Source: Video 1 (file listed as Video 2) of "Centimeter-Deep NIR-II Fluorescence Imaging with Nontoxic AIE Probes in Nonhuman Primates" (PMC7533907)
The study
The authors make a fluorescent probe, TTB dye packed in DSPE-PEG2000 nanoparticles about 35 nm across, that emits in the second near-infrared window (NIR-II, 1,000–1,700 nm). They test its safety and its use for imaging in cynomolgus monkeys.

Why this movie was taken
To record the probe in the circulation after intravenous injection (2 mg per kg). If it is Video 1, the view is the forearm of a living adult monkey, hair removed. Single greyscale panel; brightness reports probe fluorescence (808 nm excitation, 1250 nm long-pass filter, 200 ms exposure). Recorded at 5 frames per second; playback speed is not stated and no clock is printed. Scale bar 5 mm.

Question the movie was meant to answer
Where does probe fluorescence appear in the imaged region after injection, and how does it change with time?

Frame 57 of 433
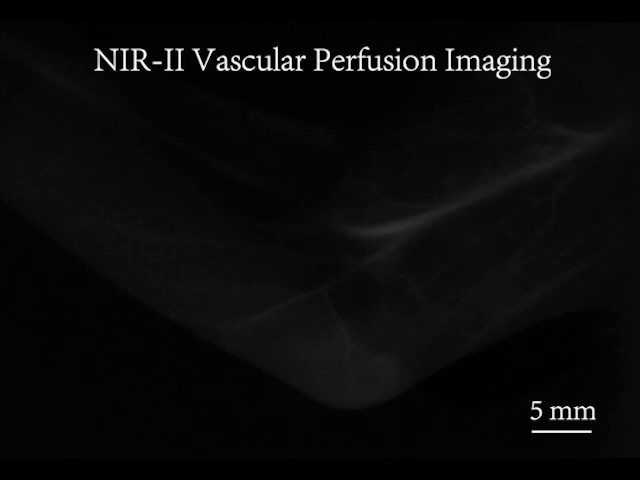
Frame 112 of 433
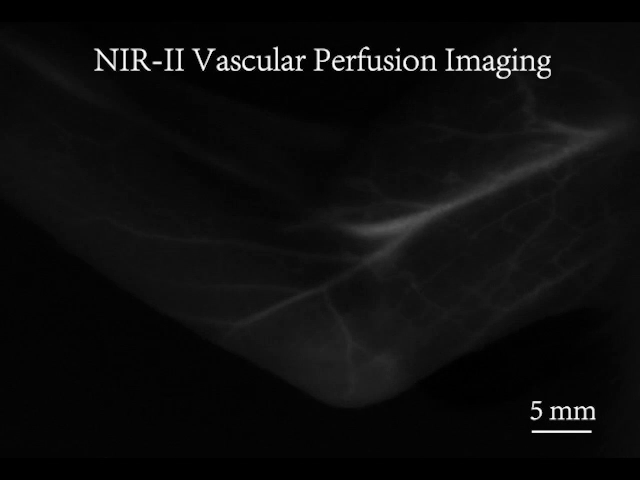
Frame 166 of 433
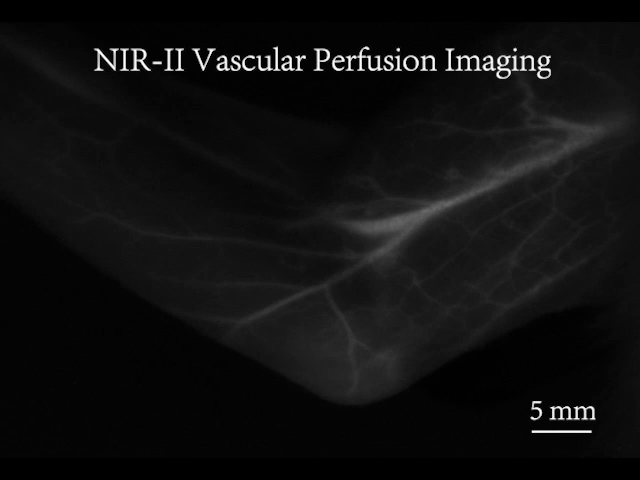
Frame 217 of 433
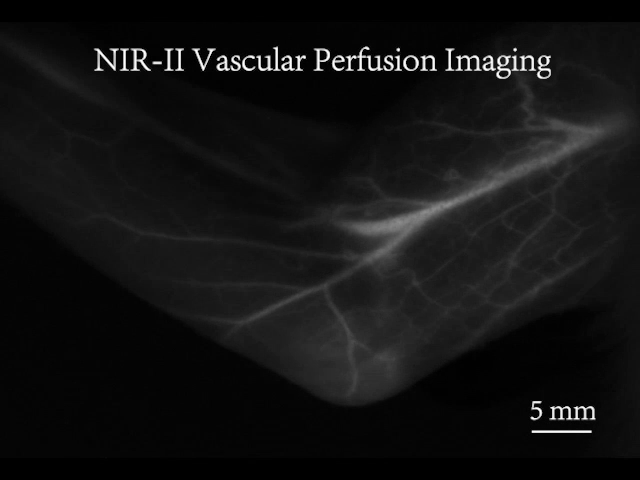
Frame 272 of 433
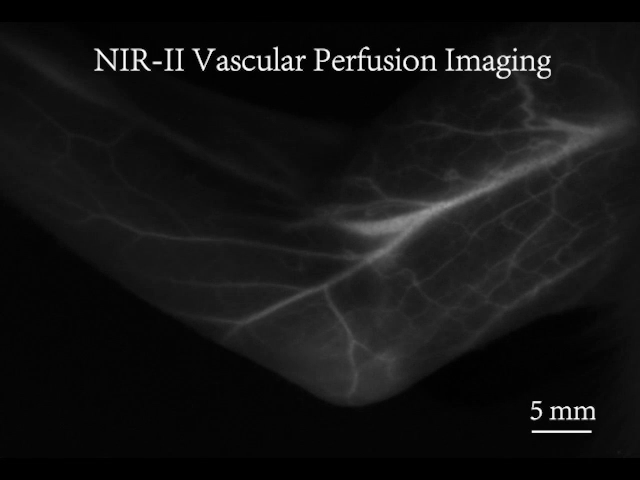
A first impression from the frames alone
One apparent trunk behaves as two vessels: an early, softer one and a later, sharper one overlying it. In the frames, the trunk appears by frames 5-13 as a soft line. Its middle stretch later becomes sharper and measures narrower (about 1.2 to 1.0 mm in the notes) while the oblique branch that runs into it brightens. Its ends also reach their shoulders and plateau before the middle stretch does. A single vessel filling evenly should not look narrower as it gains probe. Arteries and veins commonly run together in limbs. The inference is a deep artery partly covered by a superficial vein, so artery and vein could be separated in one projection by timing alone. A slow arterial branch remains possible, because the oblique branch is first traced only about half a second after the trunk.

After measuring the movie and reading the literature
One bright arm vessel is probably really two
In one movie of one monkey's arm, the middle of what looks like a single glowing vessel fills later than both of its ends, in step with a side branch, so it probably contains two vessels, most likely an artery and a surface vein.

After intravenous injection, one bright trunk dominates this view of a single monkey's inner arm. The first reader suspected two vessels. The timing supports that; their identity and exact layout are not proven. No Doppler or depth exists for this segment, and flow direction could not be read.

The ends and the middle of the trunk do not fill together. On the ridge, the bend and far end reach half of their final brightness near frames 105-112 and the middle at 121-127, like the oblique branch. The arm moves, so I repeated this with the signal summed across the trunk, which largely cancels sideways motion. All four stations from x416 to x491 are later than all five others, registered or raw. A mix of two curves, bend and oblique branch, describes this: the ridge is nearly all early at the bend and at x545, and 12-16% early in the middle. Six of six late vessels tested outside the reference stretch contain almost no early part. Saturation is excluded (maximum 160 of 255).

The middle narrows as it brightens at two stations, from about 0.9 to 0.7 mm and 1.1 to 0.9 mm, hardly changes at a third, and the bend widens.

The sideways offset is weaker evidence than I first thought. At x464 and x491 the early and late peaks are 3-7 px apart, with the same sign in 10 of 10 fits. But half a pixel of lasting drift in a simulated single vessel gives a similar false split. Measured on six isolated vessels, the false early flank is 0-0.22 of the late peak in frames 150-300, against 0.32 in the trunk. The excess is real but modest, so I put the offset at 65%. 'Overlying' is not shown.

Naming the vessels is inference. Early and broad suggests the main artery; late and shared with all tested surface vessels suggests a vein. The distal elbow vessel fills later than its proximal part, which a slow artery might also do. I put two vessels at 88% and artery plus vein at 75%.

The source paper says only that arteries and veins of the forearm were perfused; its Fig. 4a shows the trunk saturated. Its Fig. 5 separates a deep artery from a superficial vein in the armpit by pushing the skin, with Doppler. Fig. S16 could not be opened. The nearest paper, in pigs, tells exposed femoral artery and vein apart by filling phase. What is left is a new case of a known kind, from one movie. Doppler would settle it.

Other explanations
1. Late set is slow superficial arteries. For: distal elbow piece is later; direction unread. Against: leaves no visible surface veins (6 of 6 late). About 13%; two vessels would still be present.
2. Drift or deformation of one vessel. For: 0.5-1.7 px of simulated lasting drift gives a false sideways split of similar size, and controls give flanks up to 0.22 (frames 150-300) or 0.34 (whole movie) of the late peak. Against: it cannot readily make width-summed middle curves late and both ends early, raw or registered. As the cause of the timing difference about 4%; as the cause of the offset about 35%.
3. Display curve or saturation. Against: maximum 160 of 255; gamma 0.6-1.8 keeps the split at x464 and x491. About 1%.
4. One vessel plus tissue haze or small overlapping tributaries. For: width-summed curves include surroundings. Against: the late part is a sharp line 7-7.5 px wide continuous with the oblique branch. About 7%.

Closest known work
Nearest: PMC9682514 (opened): pig femoral artery and vein told apart by arterial and venous phases of NIR-II ICG angiography. Same principle. Differs: vessels surgically exposed, ICG, no overlapped pair unmixed.
PMC7533907 (source, opened): same species and probe; artery and vein separated by skin movement and Doppler. Differs: armpit, timing not used.
PMC3483778 (opened): neck arteries and veins separated by bolus timing in MR angiography.
PMC7086344 (opened): macaque cortex, artery or vein from flow direction, not timing.
PMC7303218 and PMC9623121: opened; passages read do not separate an overlapped pair by timing.
PMC7282620: abstract only.
Left as new: only the application to this trunk, through intact primate skin.

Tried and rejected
Zero-drift null of a check as decisive: withdrawn, because lasting sub-pixel drift gives a false split. Global-shift registration left local errors before frame 140, so the centreline shift in a check was discarded. Blind NMF was unstable. Rank of the data (one component leaves 0.12% of variance, two 0.034%) does not discriminate, since drift also adds a component. Time-shifting the bend curve gave near-zero best lags (-1.0 to 0.5 frames) at all trunk stations, including the middle, against 5.5-6.5 frames for the oblique: a pure delay does not show the split, only a mix does. Filling direction not resolvable. A check gave no output; rerun as 18. No lag in seconds, because playback speed is unknown.

